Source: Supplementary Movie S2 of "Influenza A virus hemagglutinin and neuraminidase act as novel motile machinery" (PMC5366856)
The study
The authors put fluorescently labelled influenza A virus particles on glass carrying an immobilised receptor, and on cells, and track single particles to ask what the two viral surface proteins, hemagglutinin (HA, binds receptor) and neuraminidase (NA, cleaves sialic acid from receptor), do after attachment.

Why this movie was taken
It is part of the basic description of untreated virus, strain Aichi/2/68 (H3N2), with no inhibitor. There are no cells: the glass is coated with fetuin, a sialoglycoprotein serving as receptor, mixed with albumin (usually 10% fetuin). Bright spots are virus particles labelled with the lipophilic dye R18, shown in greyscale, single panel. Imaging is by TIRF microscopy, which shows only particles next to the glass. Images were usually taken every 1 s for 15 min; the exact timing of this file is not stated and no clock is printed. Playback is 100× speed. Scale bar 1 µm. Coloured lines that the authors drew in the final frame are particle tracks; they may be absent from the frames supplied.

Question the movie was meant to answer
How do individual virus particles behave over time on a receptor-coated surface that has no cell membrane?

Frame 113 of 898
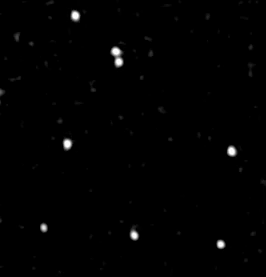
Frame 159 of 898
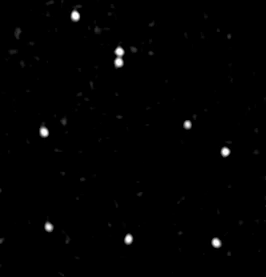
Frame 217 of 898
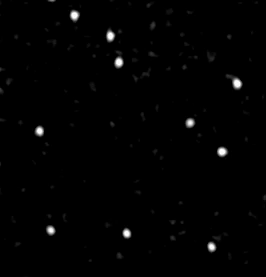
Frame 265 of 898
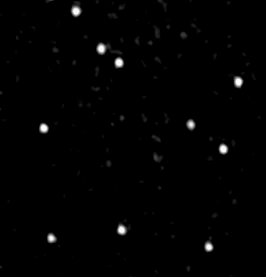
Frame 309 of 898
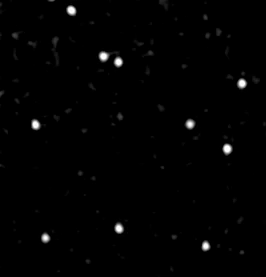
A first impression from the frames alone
Lower-right virion creeps along one straight line, pauses for about 190 frames, then resumes the same way. Seen: between about frames 103 and 333 this virion moves roughly 0.75 µm toward the lower-middle virion. It goes through plateaus separated by shifts of about 0.1–0.2 µm, nearly all in one direction. It holds within about 0.1 µm until about 521, then moves about 0.4 µm farther on the same heading by 631. Sideways spread is mostly about 0.1 µm, with one excursion of about 0.15 µm near 154–159. It turns only after about 615–631. The notes treated these shifts as isolated, and the summary gave only its net shift of 0.7 µm. Known: filamentous virions can move persistently when NA is polarised on the particle. Inference: keeping the heading across a long pause suggests a stored asymmetry, such as stripped fetuin behind the virion, a fixed HA/NA polarity, rolling about a long axis, or a linear feature of the coating. The line runs along an image axis, so a camera or processing effect must be excluded first.

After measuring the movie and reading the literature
Straight, halting virus run: probably ordinary weak persistence
One flu particle really did hop about 1.1 micrometres in nearly one direction with a long rest in the middle, but it is one event, such runs are expected somewhere in a movie of particles that tend not to turn straight back, and whether a heading survives long rests is not settled by these movies.

What could not be shown comes first. Whether this particle stored a direction rests on one pause in one particle. There are no raw camera frames and no HA/NA or receptor-trail label, and the pooled pause tests disagree.

The motion itself is real. Influenza A particles move on immobile fetuin as HA swaps receptors and NA clears them. The lower-right particle was followed in all 449 decoded frames. It hopped left 0.80 µm over frames 103-333, moved under 0.09 µm to frame 521, then went 0.38 µm farther left by 615. Spread was 0.275 µm along the line and 0.045 µm across; subtracting the steadiest neighbour leaves 1.12 µm. An upward excursion of 0.14 µm held over frames 141-173. After about frame 617 the particle turned up and later went back right.

Is it unusually straight? With random step directions, this particle matches it in 2.2% of shuffles after window scanning, and some particle in the movie in 13%. With the movie's own turning angles, the figures are 18% and 72%, but that null is partly circular. One of 18 scored particles has a straighter run, 3.69 µm, beyond either null; two more are close.

A general tendency not to turn back explains much of this. At successive 0.15 µm exits the mean turning cosine in S2 is 0.21 (0.11-0.31), against 0.02 after rotating 10-frame blocks. PR8 wild type gives 0.31 (0.14-0.48), R278K 0.14 with zero included; at 0.35 µm neither shows it. Zanamivir (0 of 10 tracks) and R103K (1 of 12) give almost no turning pairs at 0.12 µm.

Does heading survive long rests? At 0.15 µm, after waits over 60 frames, the cosine is -0.02 (n=24). At 0.25 and 0.35 µm it is 0.25 and 0.23 (n=28 each), 1.4-1.6 null SD above zero. Across rests of at least 80 frames, 9 of 20 single-step turns are under 45 degrees (5 expected, P about 0.04), but over three steps 5 of 20 are, exactly chance. Some of those tracks barely move, so drift could mimic agreement; I did not rerun without them.

The source paper calls the motion a random walk, plots no turning angles (Figs 1, 2, 3, 5) and its supplement adds none. The nearest paper opened, from the same group, reasons that spherical influenza A avoids going directly backward over its stripped trail. What is left as new is a number for that bias in these tracks; the cause is inference.

I judge it a true description of one post-hoc selected stretch of a weakly persistent walk, about 70% likely, with stored heading neither shown nor excluded.

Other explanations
(1) Receptor-depleted trail remembered through the pause, about 16%: for, immobile coating so a trail would last, and 'against' items (a) and (b) above; against, cosine -0.02 at 0.15 µm after long waits and 5 of 20 over three steps. No trail stain exists. (2) Stored asymmetry of this virion (HA/NA polarity, or rolling about a long axis), about 7%: for, near-equal steps and 167/169 deg; against, one pause only, a 0.06 µm back-shift at its end, a later turn and return; spot near round, no HA/NA label. (3) Linear feature of the coating, about 4%: for, line along x; against, no shared axis among virions, and the return lies about 0.1-0.6 µm off the line. (4) Drift, camera or processing artefact, about 3%: the steadiest neighbour does not share it and no clear pixel locking in x; raw frames not available.

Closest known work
Nearest: PMC5752937 (opened in passages), same group. Influenza C filaments move straight; spherical C and A called random; says spherical IAV can move any way except directly backward because NA strips its trail. Same: that predicts the weak persistence here. Differs: no turning-angle or pause measurement in the passages read. Left as new: only the size of the turning bias in IAV tracks (cosine 0.21 at 0.15 µm) and one virion's run. PMC6516830 (passages): filamentous IAV move for microns away from an NA-rich pole on fetuin; here shape and polarity are unknown. PMC10214370 (passages): IAV on receptor gradients, no directional bias, cites a superdiffusion argument that was not opened. PMC6107293 (not opened, listing): NA-dependent rolling.

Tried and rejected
Drift (fixed neighbour subtracted: run unchanged). Pixel locking at periods 1-4 px (none clear in x). Preferred axis (none in the main movie). Plateau turning cosine 0.29 not used as proof of persistence, because block means of a plain random walk are themselves correlated; first-passage turning with a block-rotation null replaced it. An earlier first-passage version with a 3-point median filter gave 0.31-0.35 at 0.12-0.2 µm, higher than the unfiltered 0.21-0.30. Results that weaken even the population claim: S4 0.07 (n=9) and S5 -0.14 (n=12) at 0.35 µm; main-movie null with 40-frame blocks rises to 0.11 (sd 0.04); main MSD local slopes only 0.98-1.18. Step variance is nearly equal along x and y in 103-333 (9.4 against 7.8e-4 µm2). Tests not run: long pauses restricted to mobile tracks; an angle null that leaves the target out; drift subtraction in S4 and S5. Tests not possible: raw frames, HA/NA or trail stain.

